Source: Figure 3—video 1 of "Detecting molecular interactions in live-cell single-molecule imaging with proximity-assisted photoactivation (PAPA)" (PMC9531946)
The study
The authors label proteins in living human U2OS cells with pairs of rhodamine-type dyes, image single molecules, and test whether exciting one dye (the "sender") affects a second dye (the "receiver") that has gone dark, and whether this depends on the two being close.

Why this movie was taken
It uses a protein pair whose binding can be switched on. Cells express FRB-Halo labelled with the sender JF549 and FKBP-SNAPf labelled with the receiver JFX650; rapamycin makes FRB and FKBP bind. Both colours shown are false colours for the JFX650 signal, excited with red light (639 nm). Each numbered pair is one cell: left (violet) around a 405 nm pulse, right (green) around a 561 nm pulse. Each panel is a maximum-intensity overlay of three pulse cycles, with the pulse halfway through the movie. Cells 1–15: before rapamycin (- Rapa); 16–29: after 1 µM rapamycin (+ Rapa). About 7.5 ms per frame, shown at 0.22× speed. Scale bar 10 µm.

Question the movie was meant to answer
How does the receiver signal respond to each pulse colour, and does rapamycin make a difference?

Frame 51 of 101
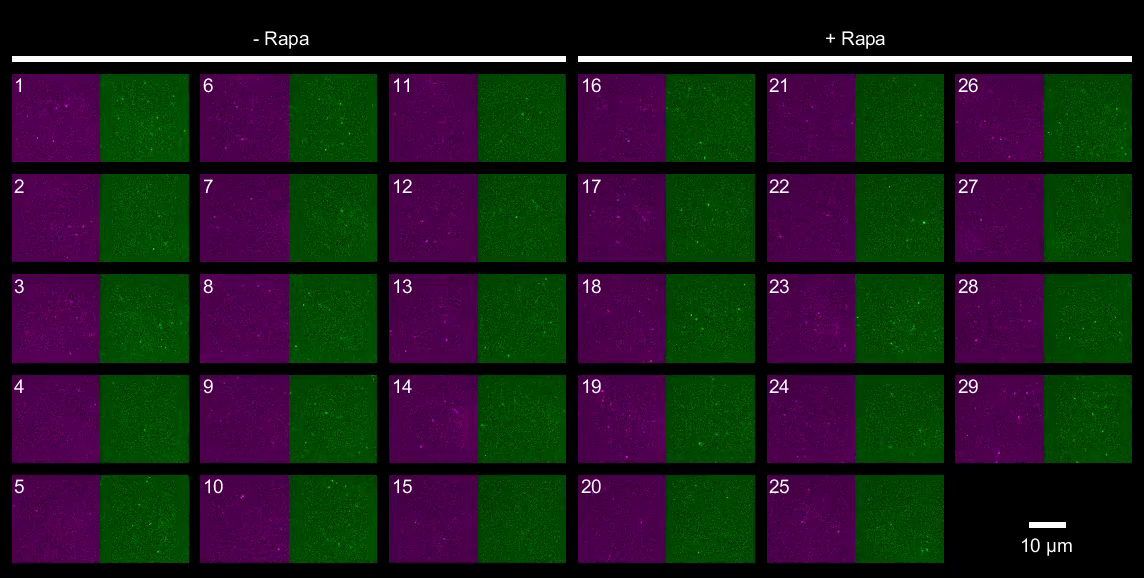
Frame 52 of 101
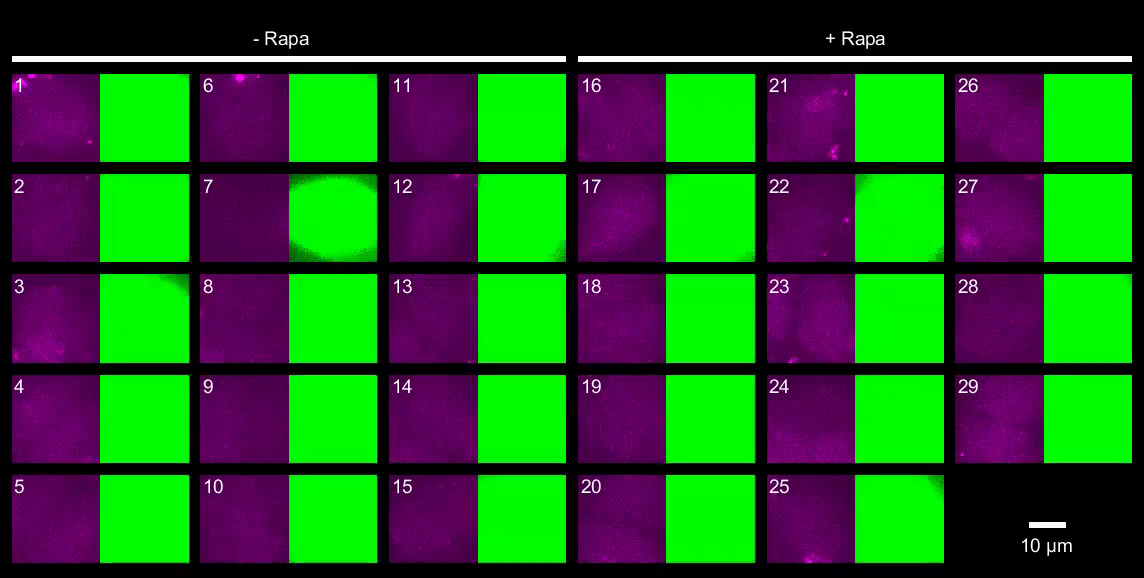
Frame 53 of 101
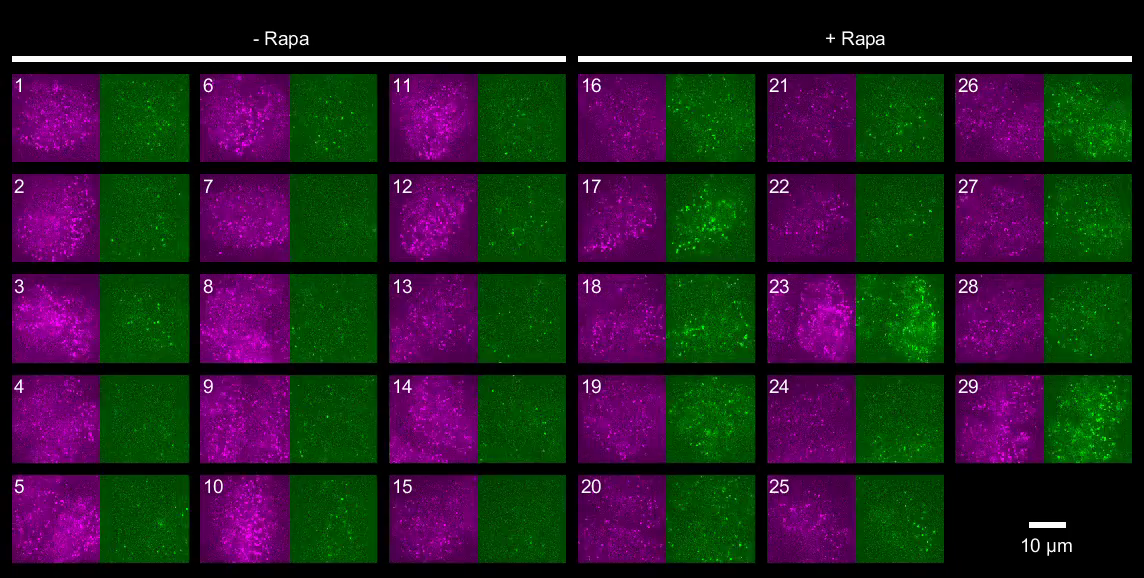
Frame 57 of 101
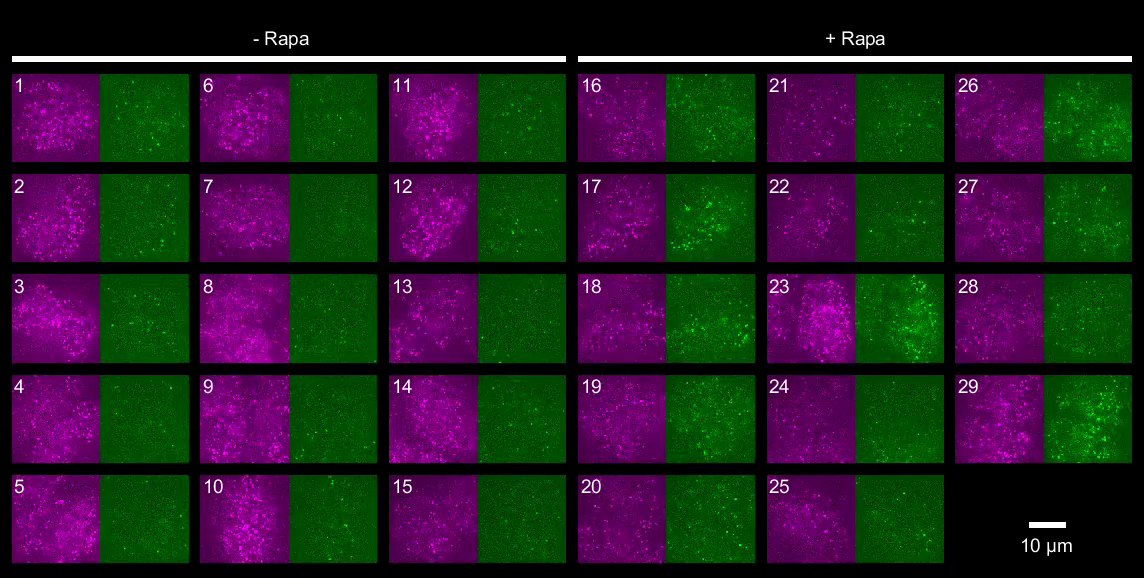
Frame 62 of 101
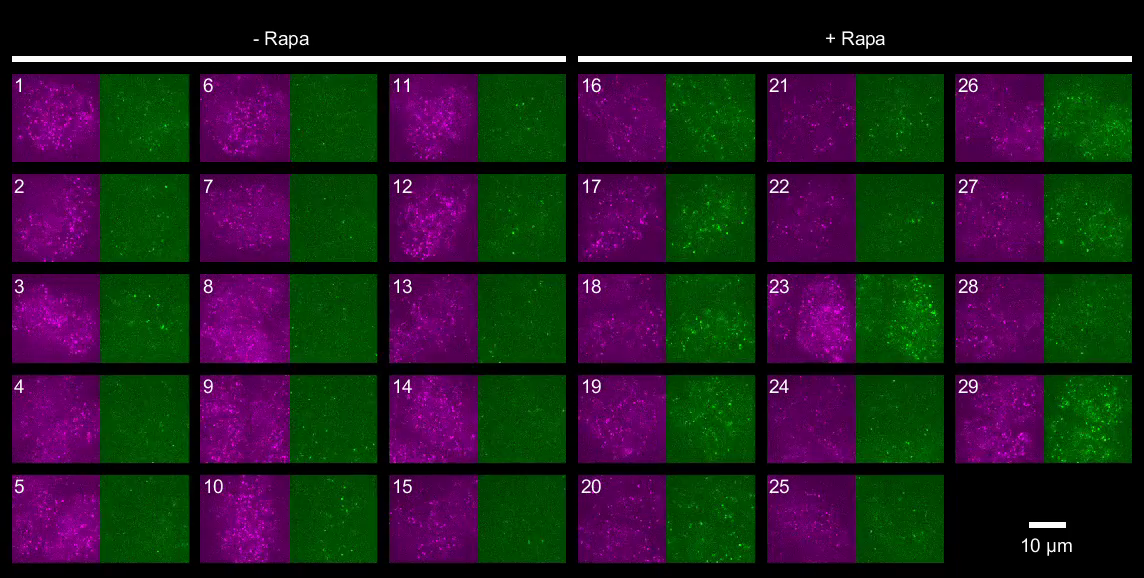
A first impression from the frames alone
Rapamycin-treated cells wake fewer receivers with violet light, although proximity should if anything raise that response. Seen: violet-woken signal is weaker in most treated cells (clearly in 21, 22, 24, 25) than in most untreated cells; the notes put the difference at about two fifths of the added signal. Reasoning: if violet light also excites some JF549, rapamycin-held pairs should gain a little extra reactivation, so a lower violet response is unexpected. Inference: candidates are lower labelling or imaging order, receivers already bleached, or a real effect of a bound partner, such as the sender competing for violet excitation or changing how much JFX650 enters or leaves the dark state. The difference matters because violet is the denominator of the green-to-violet ratio, so it inflates the apparent proximity effect.

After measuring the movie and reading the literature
Violet-woken dye signal is lower after rapamycin
In one movie, 12 of 14 cells imaged after rapamycin show less violet-woken dye signal than every one of 15 different cells imaged before it; the paper's own plot already shows the drop, and its cause, probably some emptying of a shared dark pool by green pulses plus unmatched cells, was not tested.

The movie asks whether bringing a sender dye next to a darkened receiver lets green light wake it; violet light, which wakes receivers directly, is the yardstick. The first reader noticed that the yardstick is shorter after rapamycin. What cannot be settled comes first: the two groups are different cells, no total-label image is given, and the DMSO control is published only as a ratio, so no cause is tested here.

The drop is real. The violet step averages 38.8 units in 15 untreated and 22.9 in 14 treated cells (ratio 0.59, 95% 0.48-0.72). Twelve of 14 treated cells fall below every untreated one, two of them barely; cells 23 and 29 are as bright as untreated cells. Decay is the same. The paper's raw traces, averaged over 9 and 15 cells, show it too, at about two thirds. So the authors plotted it, although the legend notes only that violet reactivation occurred in both.

One documented cause was missing from the first reader's list: violet and green empty the same dark pool and block each other (Figure 1-supplement 1c,d). In Figure 1c violet steps decline faster in the linked than in the cleaved pair.

Several measurements say this is not enough. A 7 ms violet pulse empties about 12% of the pool, so a similar green step should cost about 8-10% (inference). The after/before ratio stays at 0.66-0.69. With TMR as sender a much larger green step hardly lowers the next violet step. The first violet pulse, before any green, already looks about 20% lower, with 8% less receiver fluorescence beforehand (by eye, error about 0.1).

The remainder is either a property of bound pairs or of unmatched cells. Single H2B-tagged receivers wake with violet at 14.3% with a sender and 13.6% without, which argues against the former, although those long pulses test pool size better than wake rate. Violet peaks in Figure 1a look lower with sender, in unmatched labelling. The 405 nm frame is brighter in treated cells, so a weaker dose is unlikely. The androgen receptor traces show a smaller drop, about 0.83, with a lower baseline. I favour partial depletion plus unmatched cells (about 60%); the second part rests on elimination.

The paper's conclusion stands: green signal alone rises 3.9-fold, while the ratio in this movie is inflated by up to about 1.7-fold. Later papers still treat violet as proximity-independent in the passages read. The deciding test is the first violet step, normalised to starting receiver fluorescence, in the same cells, with DMSO and receiver-only controls.

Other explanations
(a) Green-pulse depletion alone, about 10%: right direction, too small, see above. (b) Lower receiver label alone, about 10%: for it, slightly lower baselines; against it, only 8% lower pre-pulse fluorescence; these movie cells have no total-label image. (c) A bound sender competing for violet light or altering entry to or exit from the dark state, about 8%: for it, the first-pulse deficit, and in Fig 1a violet peaks look lower with sender than without (by eye; label amounts not matched and green pulses also intervene). Against it, H2B-Halo-SNAPf single molecules wake with violet at 14.3% with sender and 13.6% without. Limit: those pulses were 10 frames long and partly saturating, so they test pool size better than wake rate; another fusion, no rapamycin. (d) Strong red light weakly exciting JF549 and draining the pool in bound pairs, about 7%: for it, the first-pulse deficit; against it, the same H2B control under continuous red light. (e) Weaker 405 dose or less sender, about 3%: against it, brighter 405 frame in treated cells, whose source (bleed-through or autofluorescence) is not known. (f) Display artefact, about 2%: against it, the raw traces agree.

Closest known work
Nearest: the source paper PMC9531946 (opened): same experiment, drop plotted, mutual occlusion reported. What is left as new is only the per-cell size of the drop in this movie and the remark that it enters the ratio's denominator. PMC11723585 (passages read): uses DR as a proximity-independent internal control; PAPA against DR per cell is sublinear, put down to saturated binding; no violet drop discussed there. PMC12132478 (passages read): green/violet ratio normalised to a non-interacting control, with spontaneous reactivation subtracted; no correction for green depleting violet in those passages. Three searches gave no closer paper.

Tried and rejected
Sum test V+G in the movie: +Rapa/-Rapa is 0.86 at V+G (p=0.06), 0.73 at V+0.5G (p=0.005), 1.09 at V+2G; the weight is free, so not used as evidence. Cell-level V against G in treated cells is positive (rho 0.82, n=14), the opposite sign to a simple depletion effect, though cell brightness would dominate it. 405-frame signal does not predict the violet step within either group (rho 0.13 and 0.14). A first crude first-pulse ratio (about 0.56) relied on an assumed decay curve; replaced by the matched-time value (about 0.8), showing how soft that number is. fig4-video1 cycles were measured but the design makes them no test.

